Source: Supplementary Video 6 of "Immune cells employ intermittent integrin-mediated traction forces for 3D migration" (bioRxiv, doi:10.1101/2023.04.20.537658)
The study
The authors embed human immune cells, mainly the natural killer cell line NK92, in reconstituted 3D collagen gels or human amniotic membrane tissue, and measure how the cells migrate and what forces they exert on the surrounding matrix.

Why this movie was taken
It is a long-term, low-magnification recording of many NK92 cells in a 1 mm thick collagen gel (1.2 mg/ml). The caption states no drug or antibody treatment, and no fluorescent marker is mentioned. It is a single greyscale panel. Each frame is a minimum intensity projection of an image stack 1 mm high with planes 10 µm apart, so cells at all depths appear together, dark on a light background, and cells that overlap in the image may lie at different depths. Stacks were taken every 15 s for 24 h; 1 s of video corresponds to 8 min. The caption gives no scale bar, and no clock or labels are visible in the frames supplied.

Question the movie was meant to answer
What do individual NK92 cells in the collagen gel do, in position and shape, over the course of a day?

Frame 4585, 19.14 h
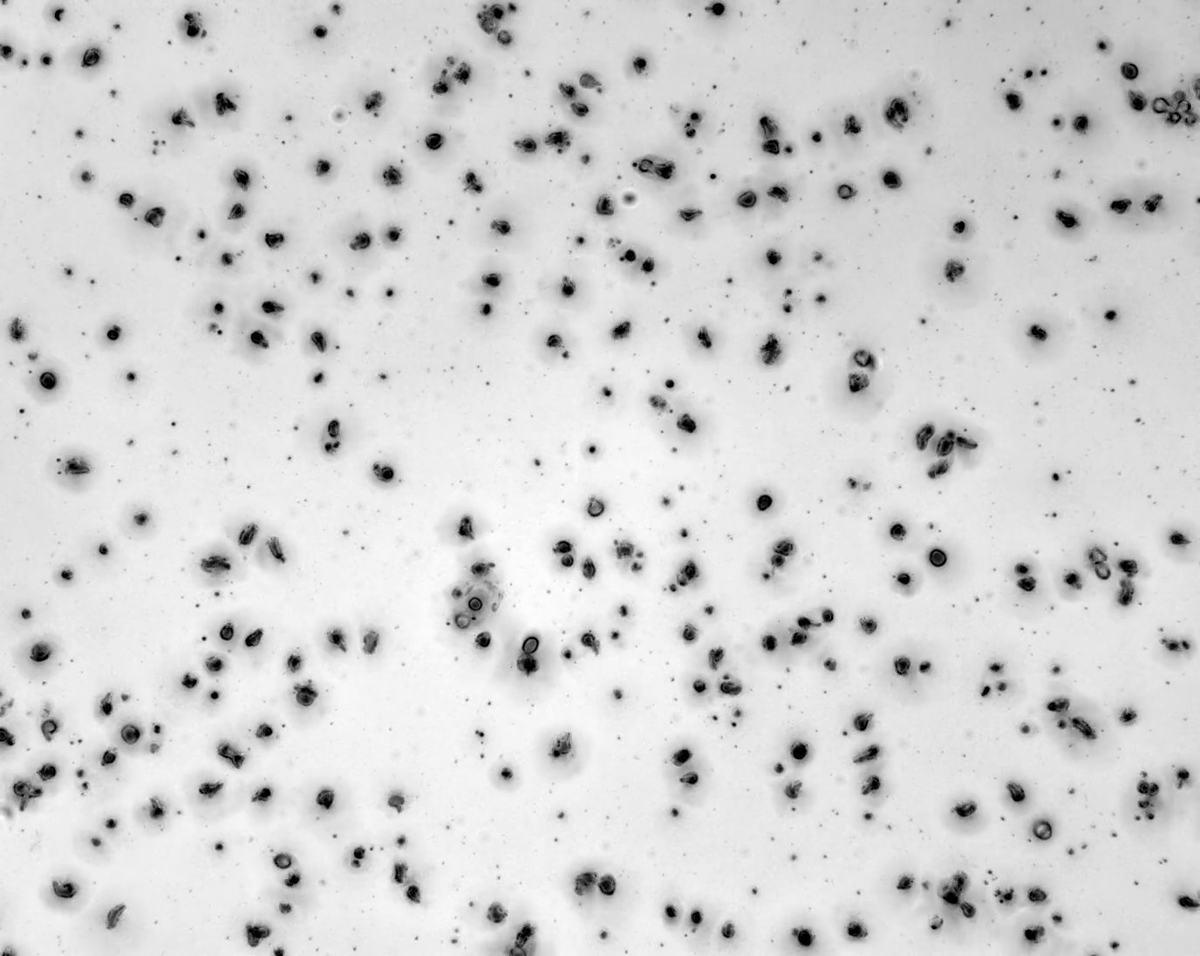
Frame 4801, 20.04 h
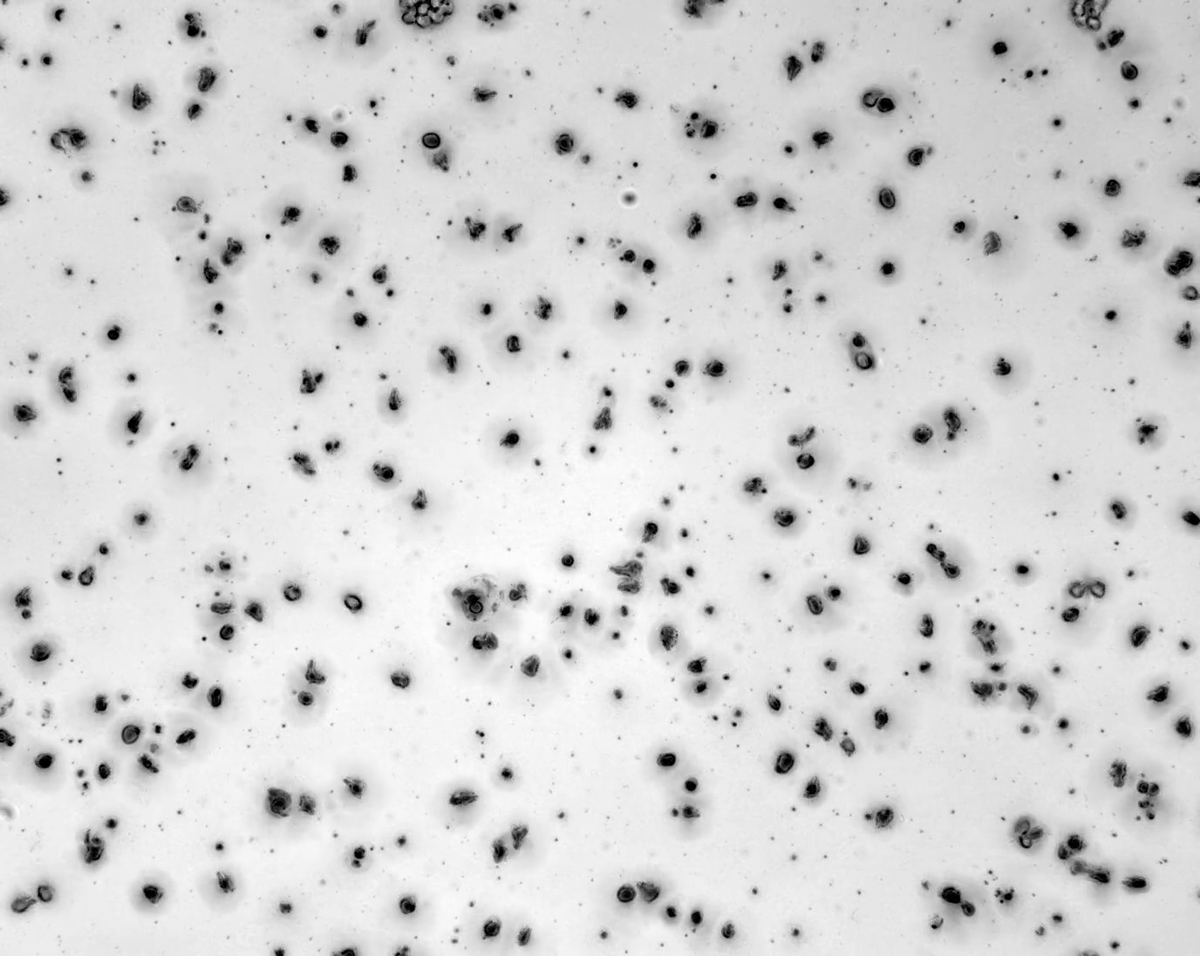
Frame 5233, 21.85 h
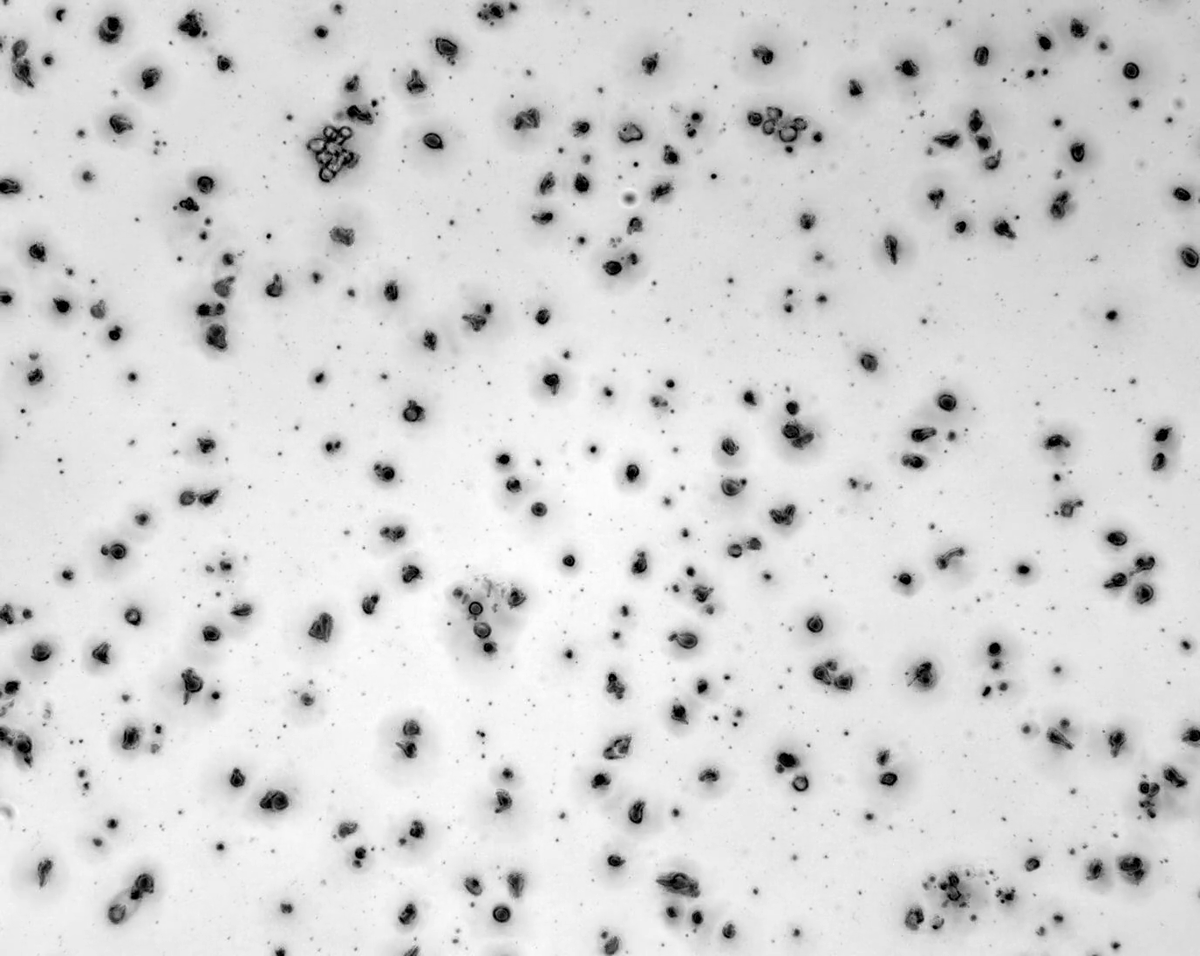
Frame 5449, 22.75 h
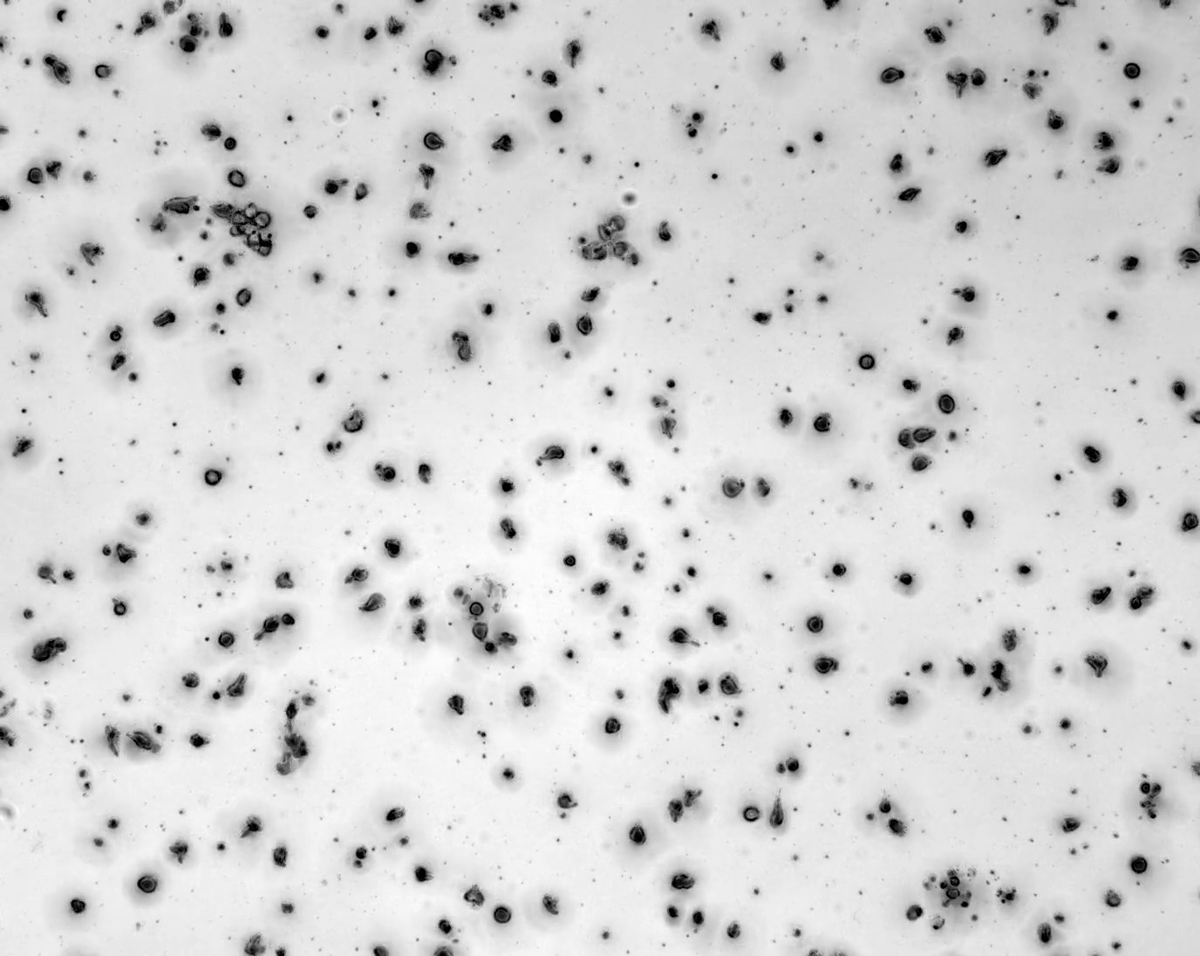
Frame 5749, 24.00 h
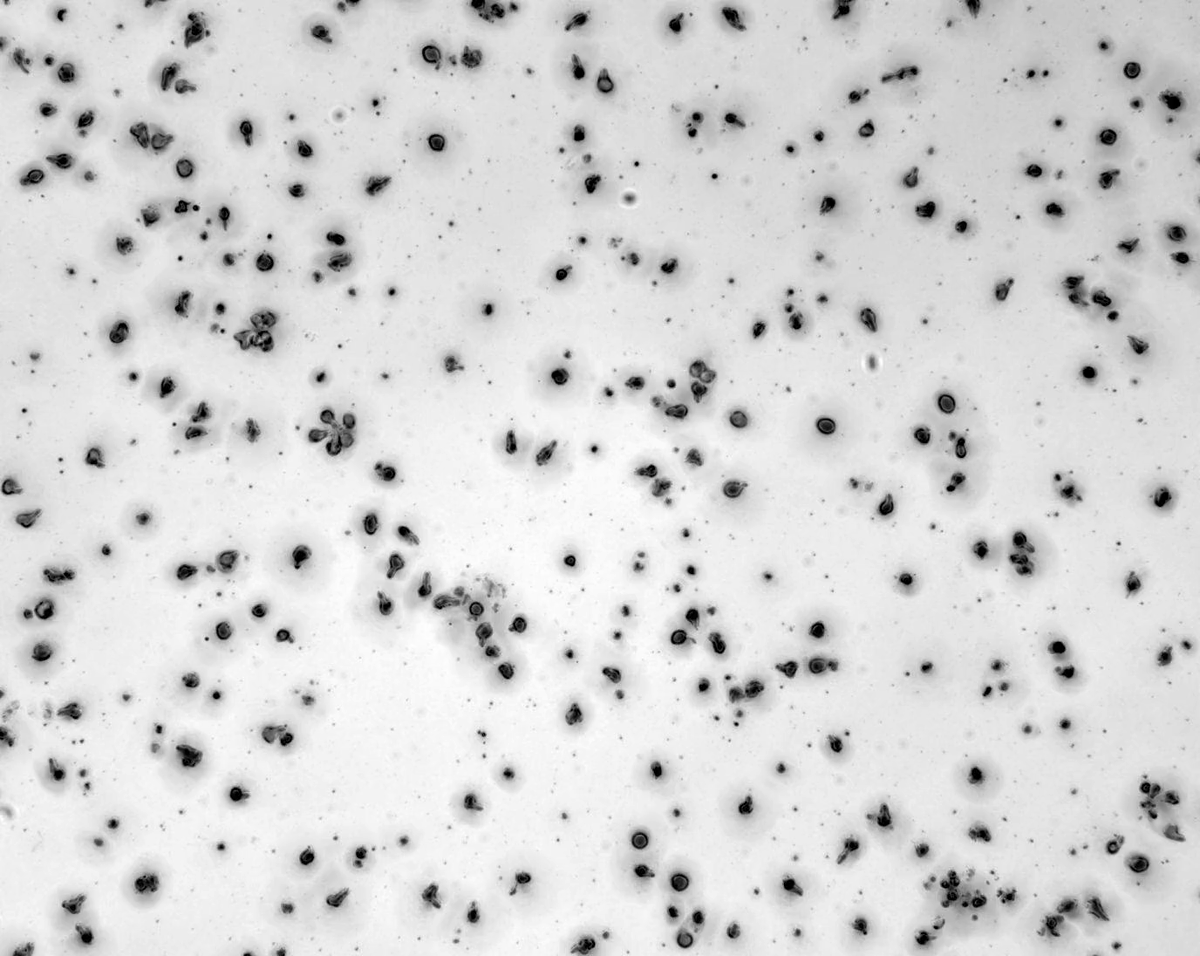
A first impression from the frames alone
Petal-like rosette with rounded ends outward and narrow ends meeting at a hub. Seen: five or six cells splay as petals joined at their narrow ends and keep company for hours while drifting. Three-armed arrangements appear in other groups. Established: migrating lymphocytes usually carry a narrow uropod at the rear, rich in adhesion molecules. Inference: cells may adhere uropod to uropod while their fronts pull outward, a tug-of-war that would give cohesion with slow, reversing travel. Which end is the front is not shown by any marker.

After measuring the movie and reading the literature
Immune cells joined in a travelling rosette
In a day-long movie of natural killer cells in collagen, one group of four to five cells, joined at a hub with round ends outward, travelled together for three hours and gained a member when one cell divided in place.

Not tested, and needed: no marker, depth data, adhesion block or hub cut exists here, so neither uropods nor pulling is demonstrated.

What is seen is a real group. The rosette enters from the top edge at about 20.9 h and is followed through 73 of 73 kept frames to the end, over a net 769 px. At many times its cells are drops whose narrow ends converge on a hub; at others they look like packed rings. Field drift is under 6 px and there are no splices. Chance overlap in projection cannot give such joint travel. In two episodes other cells overlap the group and part again, by eye. The clear tail-in pattern was followed in one of two large groups; one pair and two trios look similar.

Which end is the rear? In isolated elongated cells the narrow end trailed in 69% of 1,806 steps and led in 26%, against 33% and 33% when shuffled. That favours fronts outward. But the most strongly tailed cells, which resemble petals most, gave 59% v 28% for the next step (n=29) and 45% v 45% for the previous one (n=20), so the inference does not carry over cleanly. Direct petal taper is also weak: 21/26 at one setting, 13/21 at another.

The tug-of-war predicts slow, reversing travel. This rosette's path straightness is 0.78 and its median 10 min displacement, 46 px, is exceeded by 3.6% of 3,936 single-cell segments. Linking limits bias that comparison, and one rosette cannot show that groups outrun single cells. Passive drift is unlikely but not closed: the two large groups share a general heading, at more than twofold different speeds.

One further event: a petal rounds into a large ring, shows a bar like a metaphase plate, cleaves, and both daughters seem to stay, taking the group from about four to five. This is one division in one group. The second group meanwhile lost about half its cells, so retention is not general.

Word searches of the preprint and supplement found no mention of groups, and Figure 4, the only figure opened, shows single cells. The arrangement is known elsewhere: B lymphocytes on collagen IV join by their uropods into radial, motile clusters (PMC5895587). So I judge this a new case of a known kind, with rear-to-rear adhesion about 65% likely. What is left as new is the NK92 example and the single division inside it.

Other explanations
1. Sister cells that fail to separate. For: 1 of 1 observed division left both daughters in the group, by eye; cells overlapping it in 2 episodes part again, though exchange during overlap is not excluded. Against: origin of the first four is off-field; the second group loses about half its cells. Explains membership, not radial polarity; compatible with the main explanation. About 0.45 as a contributor.
2. Overlap of cells at different depths. Against: joint travel over 769 px in 73 kept frames. Under 0.03.
3. Passive drift in liquid or at a gel surface. For: both large groups move left and down on average (-55,+34 and -9,+25 px per 15 min), about 40 degrees apart, and their 30 min fluctuations correlate 0.38 in x, from about 6 intervals with hand-read positions for the second group. Against: 15 min correlations 0.13 and -0.18; speeds differ more than twofold; nearby specks stay still by eye; cells change arrangement and shape every few minutes. Halo is like that of single cells (12.0 v 12.3), but halo is a poor depth gauge. Pure drift about 0.1; active travel at a gel interface rather than inside the gel is not excluded.
4. Fronts face the hub. For: unclear polarity in strongly tailed singles. Against: the population trend. About 0.15.
5. Packing of adhesive round cells, drop shape only from crowding. For: ring-like frames, weak taper measure. Against: long separate drops with spokes. About 0.15.

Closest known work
PMC5895587 (passages opened): B lymphocytes (JY line) collide by actin-rich protrusions, reorient, and form stable contacts through their uropods, giving clusters of radially oriented cells on collagen IV, whose diffusion stays nearly constant with group size. Same: radial arrangement, cohesion with retained motility. Differs: B cells on coated collagen IV, assembly by collision, uropods identified; here NK92 cells in a collagen gel, no marker, and one member dividing inside the group.
Seen only as search abstracts, not opened: PMC6143661 (LFA-1/ICAM-1-dependent T-cell aggregates in tumours), PMC6650390 (NK cells in collagen microwells), PMC12077783 (simulated clusters of randomly moving cells travel persistently).
Left as new: the NK92 example and the single in-place division. Searching was limited to three queries.

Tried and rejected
Drift, repeated frames, splices. Shared flow: tested with few, partly hand-read points, not decisive alone. Halo as sign of floating: no difference. Petal taper: first version failed, second weak. Automatic back-tracking jumped to other cells and was replaced by seeded tracking. Size census mostly caught chance neighbours and was not used to count rosettes. Long-lag single-cell comparison (only 23 segments at 2 h) not relied on. Whether the sum of petal directions predicts travel was not tested. My first draft misquoted the taper counts and omitted the strongly tailed cells; both are corrected here.

